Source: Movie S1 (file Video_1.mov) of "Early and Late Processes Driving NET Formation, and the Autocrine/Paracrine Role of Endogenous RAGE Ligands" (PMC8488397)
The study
The authors isolate neutrophils from the blood of healthy donors, let them adhere to poly-L-lysine-coated coverslips, stimulate them with physiological agonists, and ask which cellular processes belong to the early or late part of the response leading to NETs.

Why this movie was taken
To follow nuclei in living cells. Neutrophils were stimulated with 100 U/ml TNFα for 2.5 h, with no inhibitor mentioned; then Hoechst 33342 (cell-permeable, stains all nuclei; blue) and propidium iodide (cell-impermeable, stains DNA once the cell membrane has ruptured; red, pink where it overlaps blue) were added. The grey image appears to be transmitted light. Single field, confocal microscope at 37°C, 40X, no scale bar seen. The authors note that cell-permeable DNA dyes largely prevent chromatin extrusion. Timing is unsure: the caption says one picture every 10 min until 4 h total, but the printed clock runs from 0 to about 5 h 54 min over 84 frames.

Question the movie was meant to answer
Do the nuclei and membrane integrity of stimulated neutrophils change over time, and if so how and when?

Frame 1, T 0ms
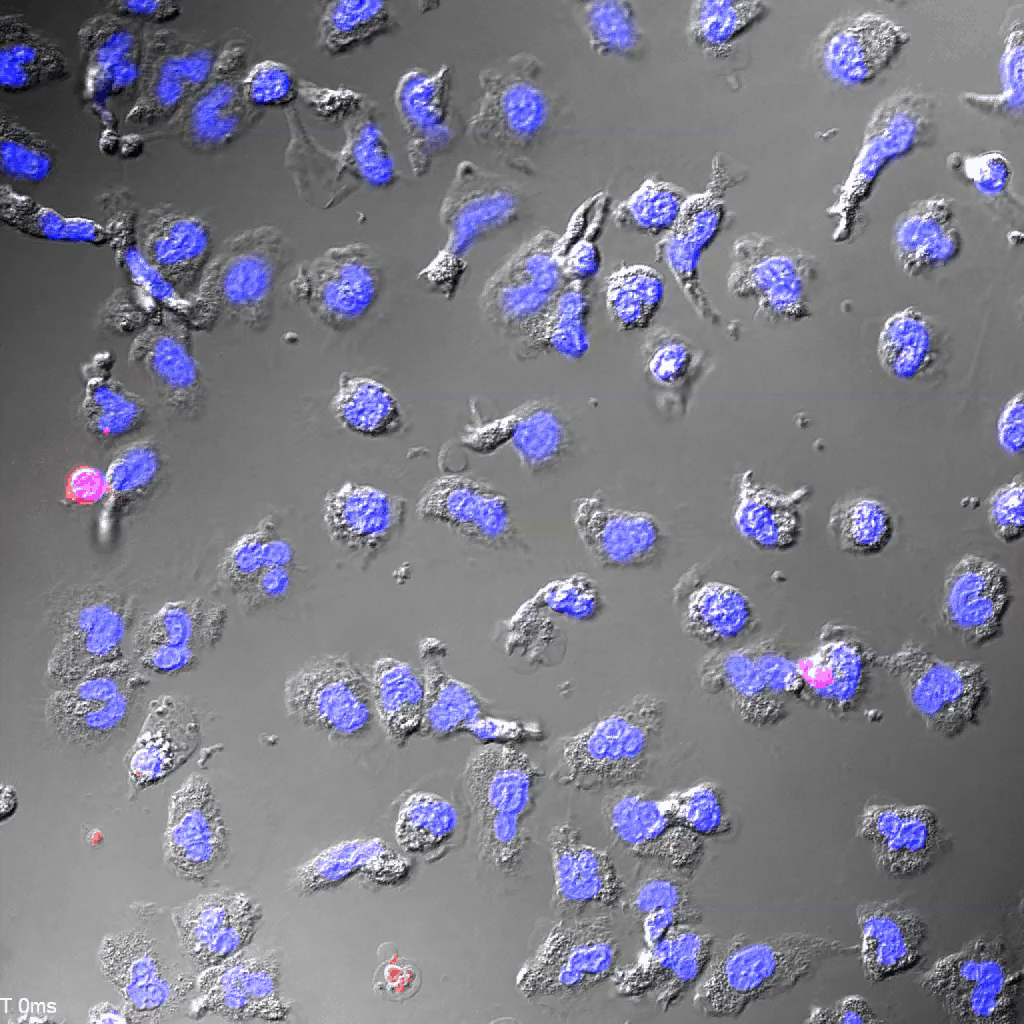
These are human neutrophils, short-lived blood cells that carry a segmented nucleus and a cytoplasm packed with protease-rich granules. They normally crawl to infected tissue to engulf and kill microbes. TNFα, acting through its receptors, primes adherent neutrophils for oxidant production and degranulation, and in some settings it promotes NET formation, in which chromatin decondenses and is released. The two DNA dyes separate two steps: Hoechst reports nuclear shape in every cell, while propidium iodide reaches DNA only after the plasma membrane fails. The movie can therefore show whether nuclei remodel before the cells rupture.

Clock zero already follows 2.5 h of TNFα. Most cells are activated but intact: they have spread granular cytoplasm or elongated with tail-like extensions, and their nuclei exclude propidium iodide. Nuclear shape is mixed. Some cells keep distinct lobes or a C-shaped nucleus, whereas others have a broad, rounded nucleus with no clear lobes, so delobulation may have begun, though overlapping lobes or focus could mimic it. A few compact bodies take up propidium iodide, including a small round cell against an intact neighbour, alongside scattered stained remnants. These probably died earlier, by an unknown route. No spread extracellular DNA is evident.

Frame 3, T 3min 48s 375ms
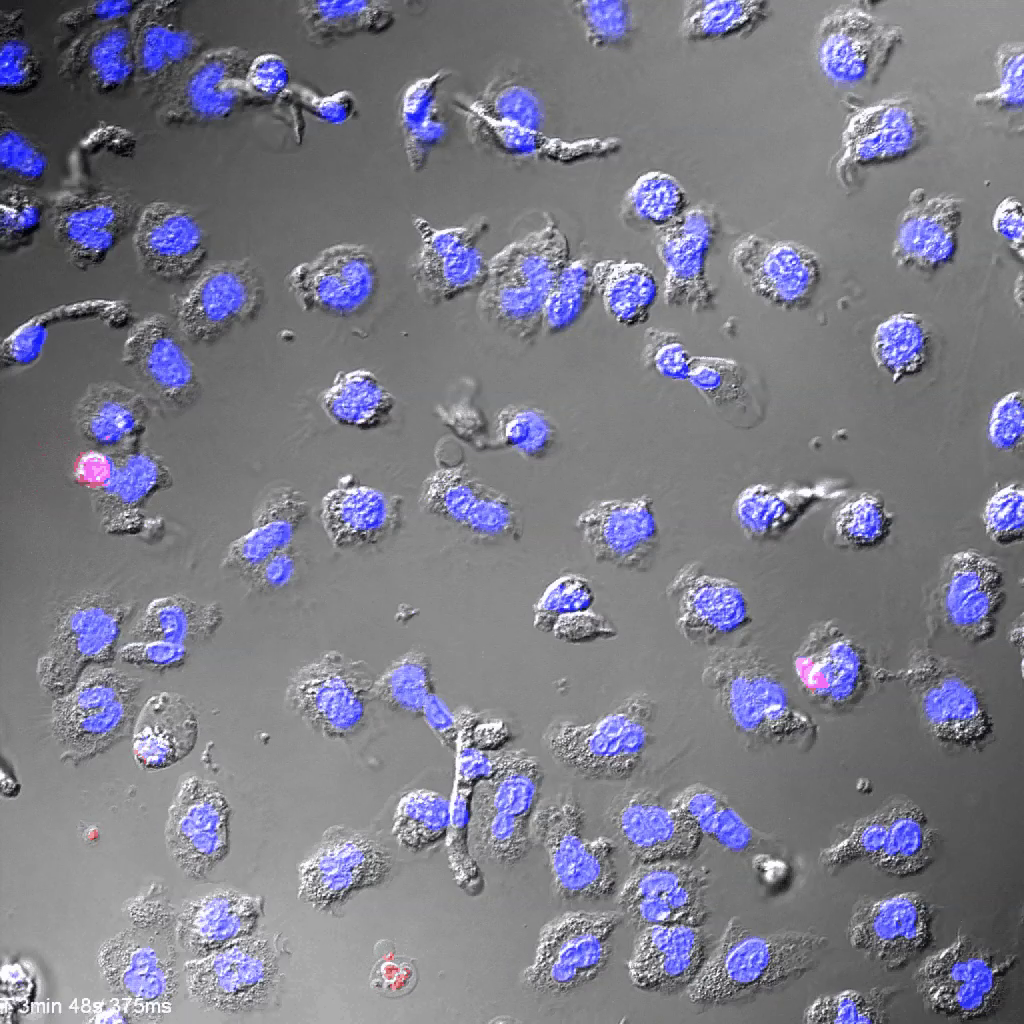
Many neutrophils are still migrating and remodelling their cytoskeleton, so the TNFα-stimulated population has not yet committed to lysis as a whole. Within about four minutes of clock time, several elongated cells shorten and spread into granular, flattened cells, while others stretch out or crawl over their neighbours. Probably actin-driven protrusion alternates with myosin contraction at the rear. One compact cell right of centre pushes out a thin, nearly granule-free lamella, and a nuclear lobe follows into it, showing that its nucleus is still segmented and pliable.

A nucleus that looked broad and rounded earlier now shows a clear notch, which supports the caution that lobe overlap can mimic delobulation. No convincing progressive rounding is visible.

Membrane integrity is also unchanged: no intact cell newly admits propidium iodide throughout its nucleus. One stained body stays with the same cell after its neighbour separates, so it is probably a remnant that the cell has bound or is engulfing.

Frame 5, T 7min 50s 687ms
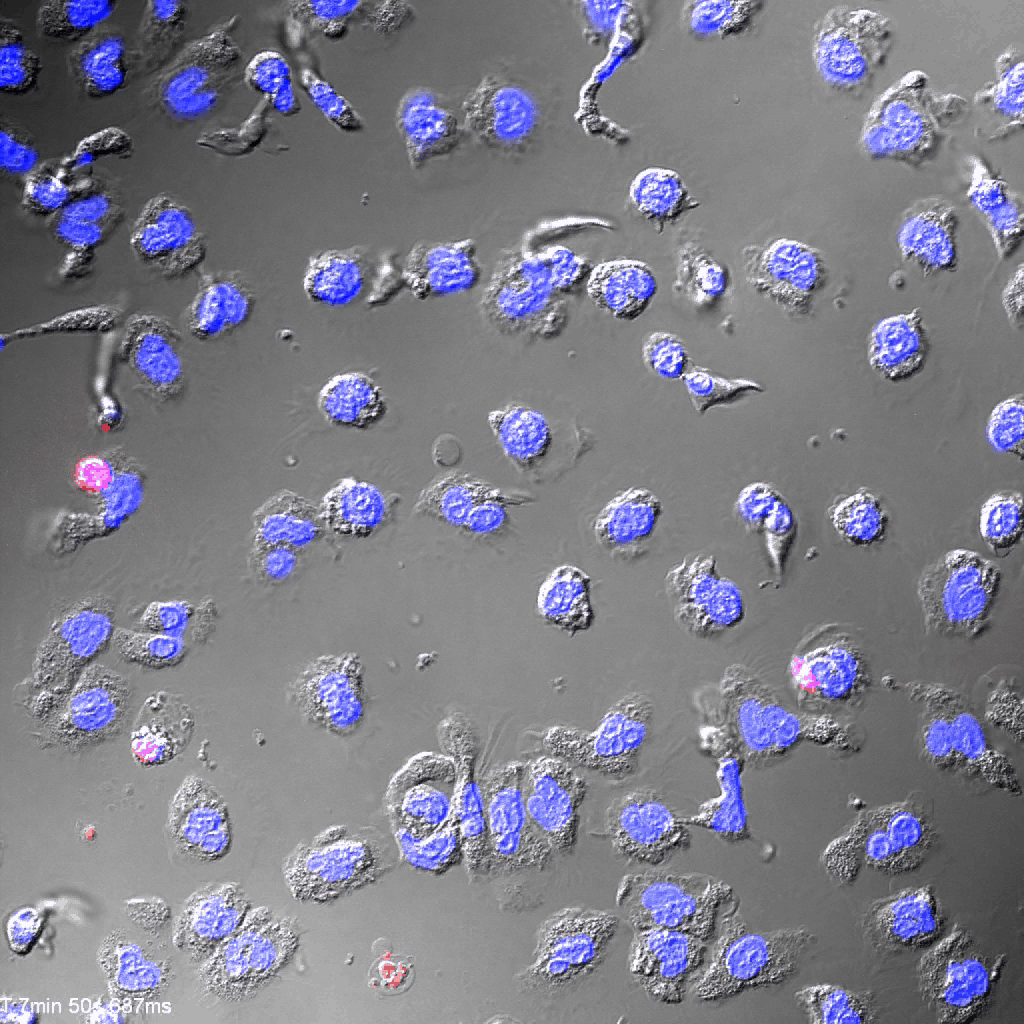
The neutrophils are still contracting, extending and squeezing past one another, and their nuclei are deformed by that movement rather than progressively rounding. One cell below and right of centre crawls up to a neighbour while a thin strand still joins it to the cell behind, and its bilobed nucleus is drawn into a narrow wedge. Known low lamin A levels make neutrophil nuclei this pliable. Nearby, an oval nucleus becomes clearly notched, again arguing that a single broad outline is not proof of delobulation. The cell that had spread a thin lamella pulls it into a pointed process, its two nuclear lobes still separate.

One vacuolated cell at lower left admits more propidium iodide into its small, compact chromatin, so its membrane is probably failing. That condensed nucleus fits apoptotic or other death better than NET-type decondensation, though the route is unproven. Elsewhere, intact cells still exclude the dye, and no chromatin has spread outside.

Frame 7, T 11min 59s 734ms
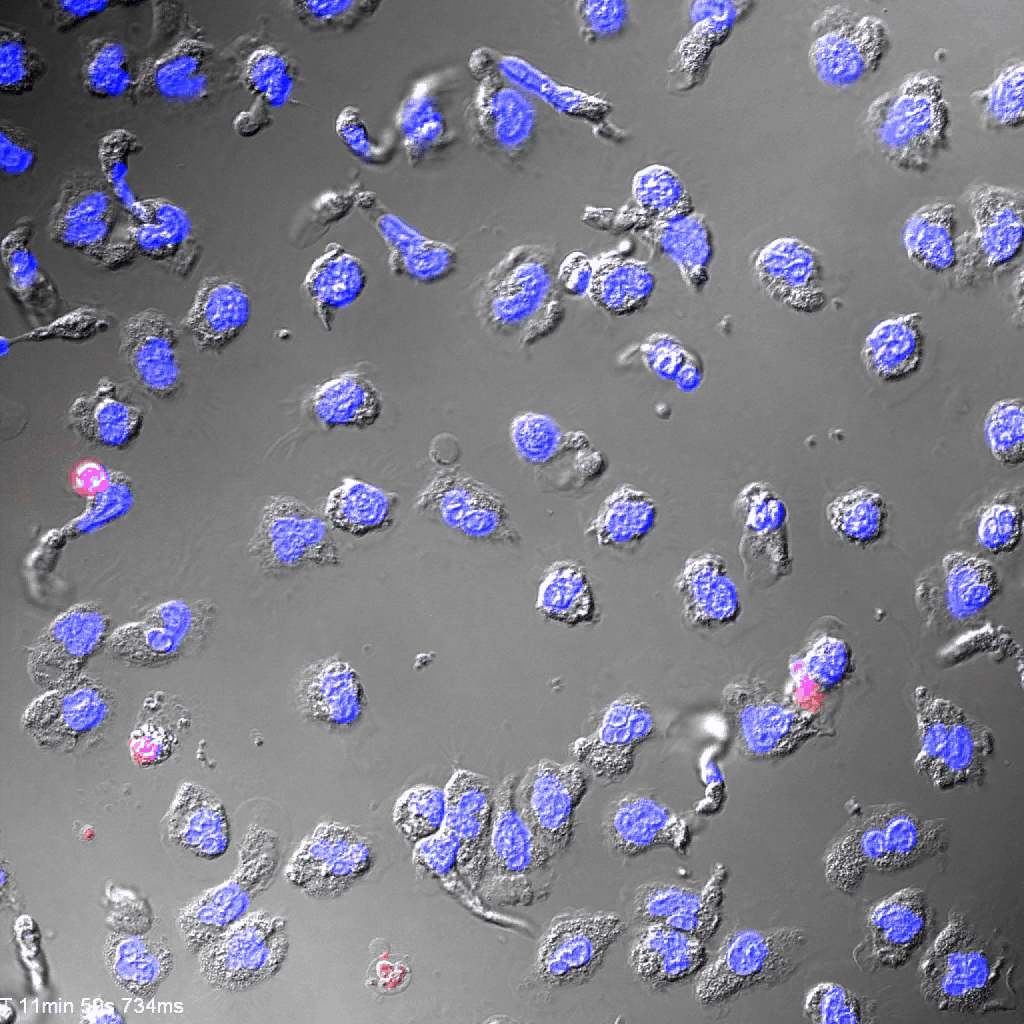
The neutrophils remain motile and keep their membrane barrier, so contact with dead material is not spreading lysis through the population. At left, the narrow cell that had been reaching out of the focal plane settles into a broad, granular cell with a propidium-iodide-negative nucleus. Below it, a neighbour still holding a stained round body extends further away and draws its own nucleus into a wedge, probably because it remains adhesively tethered.

Near the centre, granular cytoplasm moves into a thin sheet while the rounded nucleus stays behind, showing that cytoplasm and nucleus can shift separately. Another cell's separated lobes come together into one broad outline; this could be repacking rather than true delobulation, since other nuclei are stretched into rods or teardrops.

At right, stained material elongates between two intact cells. They may be pulling or engulfing a remnant; the small patch need not be a NET. The vacuolated cell's stained chromatin stays compact, again unlike NET decondensation.

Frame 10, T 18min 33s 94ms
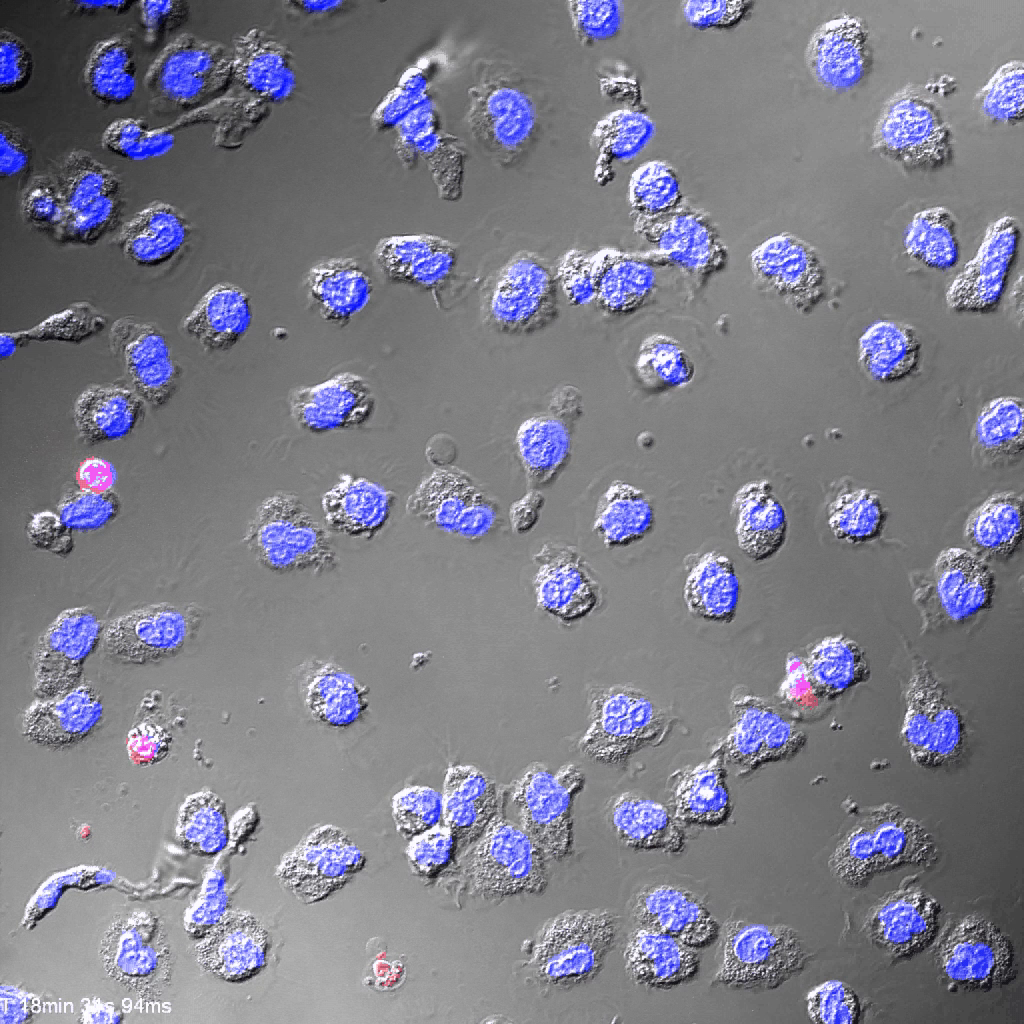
The neutrophils still turn over their cytoskeleton quickly, and their nuclei return to compact forms when the cells contract, so nuclear rounding over minutes can be elastic recovery rather than commitment to NET formation. The long, rod-nucleated cell near the upper centre shortens into a compact cell with a broad nucleus. A nearby cell pulls in its tail, probably by actomyosin contraction, and its stretched nucleus becomes a short, lobed one. At upper left, a cell squeezes free of its neighbours, first curling its nucleus and then stretching out again.

The central cell with a rounded nucleus briefly extends a long process and draws it back into a short, bulb-tipped tail. A smooth nuclear outline therefore does not mean that motility has stopped.

At right, the lower cell separates while the stained patch stays compact beside the upper cell, favouring a bound remnant over a spreading NET. No previously intact cell clearly admits propidium iodide, so membrane rupture has not spread.

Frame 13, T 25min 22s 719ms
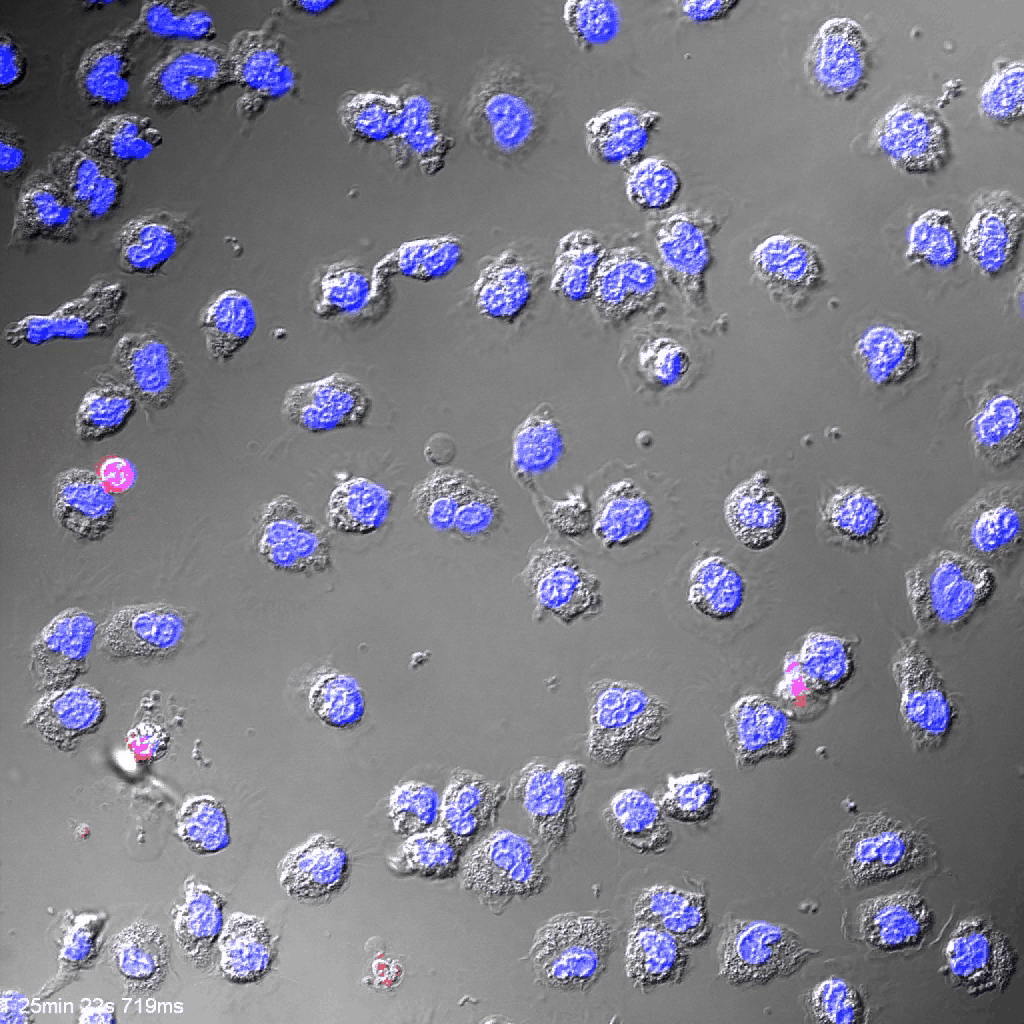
The neutrophils can still reverse their polarity within minutes, and most keep intact membranes, so cytoskeletal control persists well into TNFα stimulation. Above and left of centre, one cell directs a process toward the neighbour on one side, withdraws it, then reaches the cell on the other. At the left edge, a cell's granular cytoplasm leads while its rod-shaped nucleus follows. The central rounded-nucleus cell again swings out a thin process.

At upper left, a small, partly hidden nucleus enlarges as its cell settles into a flat, granular shape. This happens within two minutes, so spreading or a change of focal plane explains it better than chromatin decondensation.

The cell carrying the round stained body retracts its bulbous tail and becomes compact, and the body moves with it, supporting adhesion without visible engulfment. The stained chromatin at lower left and right stays compact. No new cell clearly admits propidium iodide, and no NET has spread.

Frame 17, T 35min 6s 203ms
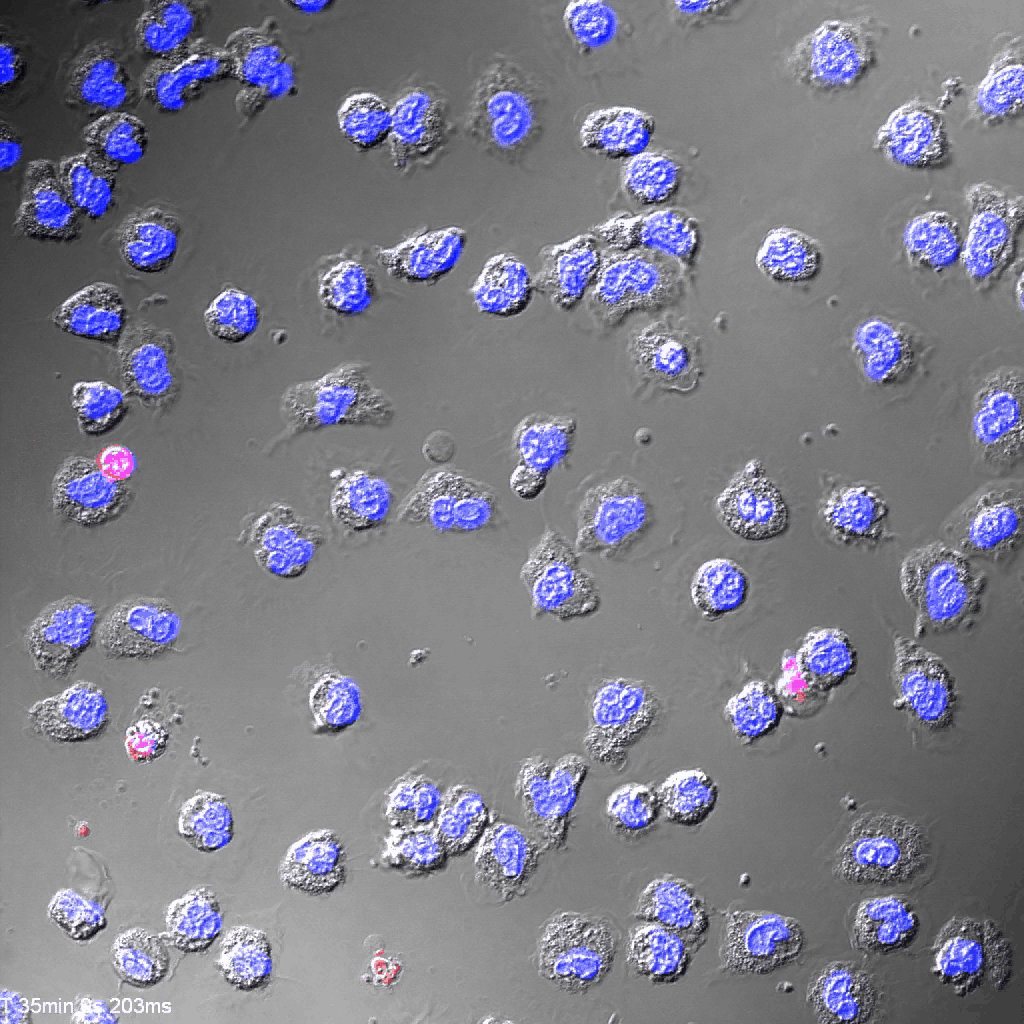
Several neutrophils are losing their long, polarized shapes, but they remain contractile and their membranes hold, so this looks like a shift in motility rather than lysis. The rod-nucleated cell at the left edge shortens steadily over about ten minutes into a teardrop, and its nucleus shortens with it. The cell that bridged to a neighbour has already withdrawn its process within the first few minutes, and the central rounded-nucleus cell reels its long extension into a small bulb, probably by actomyosin contraction.

Other cells still protrude. One left of centre spreads into a thin, granular sheet while its nucleus narrows, so nuclear outline need not enlarge when a cell flattens. Beside the stained patch at right, the lower cell briefly reaches toward it and then retracts, without visibly removing it.

Segmented, C-shaped and paired-lobe nuclei persist. No intact cell clearly becomes propidium iodide-positive, and the stained chromatin remains compact, giving no sign of NET release.

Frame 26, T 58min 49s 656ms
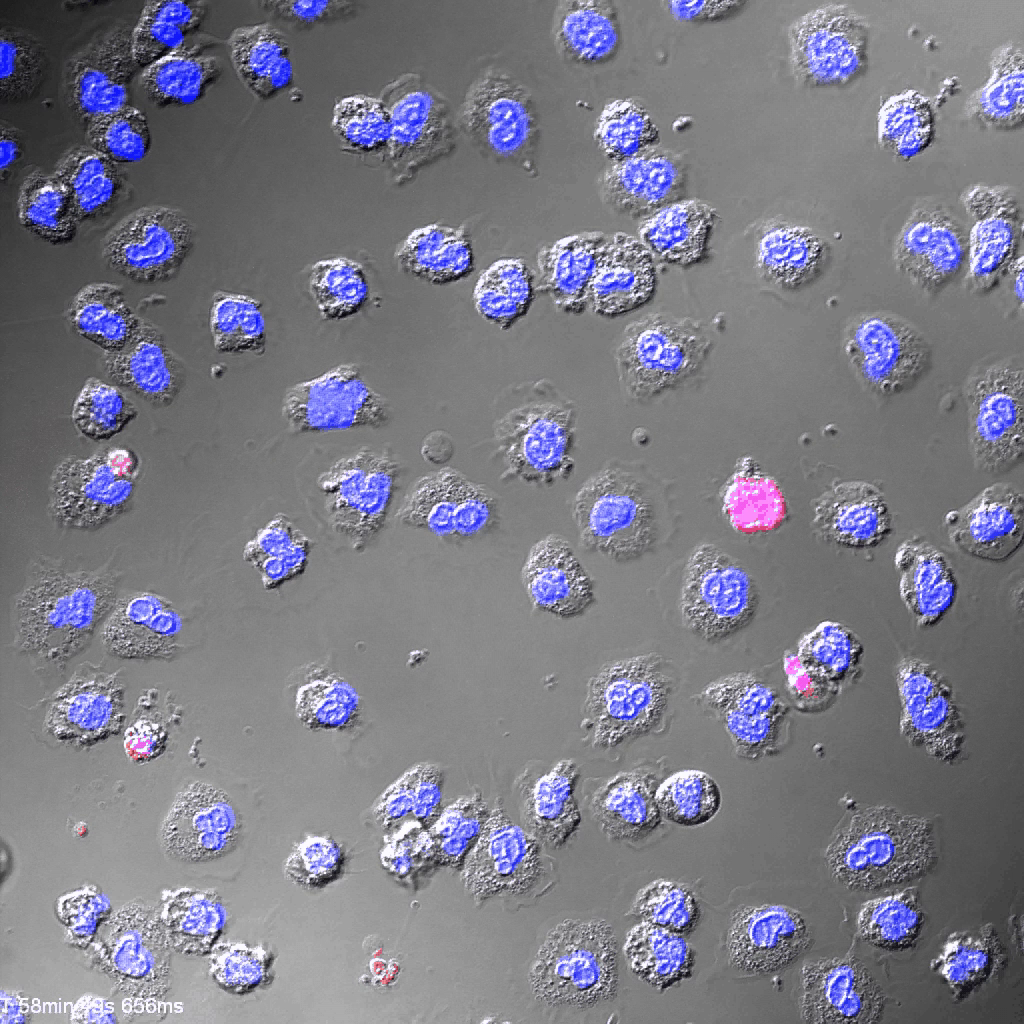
The first neutrophils now lose their nuclear organisation, one of them together with its membrane barrier, so lytic death has begun in individual cells rather than spreading through neighbours. Right of centre, a two-lobed cell that has been rounded since about 25 min blurs its lobes into one irregular nucleus by about 50 min. By 53 min its chromatin covers over twice its area at 40 min and still excludes propidium iodide; at 56 min the dye fills a broad disc nearly as wide as the cell. Nuclear change therefore precedes rupture here, by only minutes.

Left of centre, the flattened cell shows an earlier step: its narrow nucleus expands into a uniform, angular mass, nearly doubling its area in about 20 minutes, still propidium iodide-negative. The cell outline barely changes, so this is not simple flattening. The nuclear envelope has probably begun to fail; in neutrophils given the stimulant PMA, lamin B1 tears as chromatin starts to swell (PMC6138659).

Both fit NET-type death, but the DNA stays cell-sized, perhaps because Hoechst restrains extrusion. Most cells spread further and keep lobed nuclei. Near the lower clusters, another cell blebs, then rounds smoothly with its nucleus still compact; its fate is open.

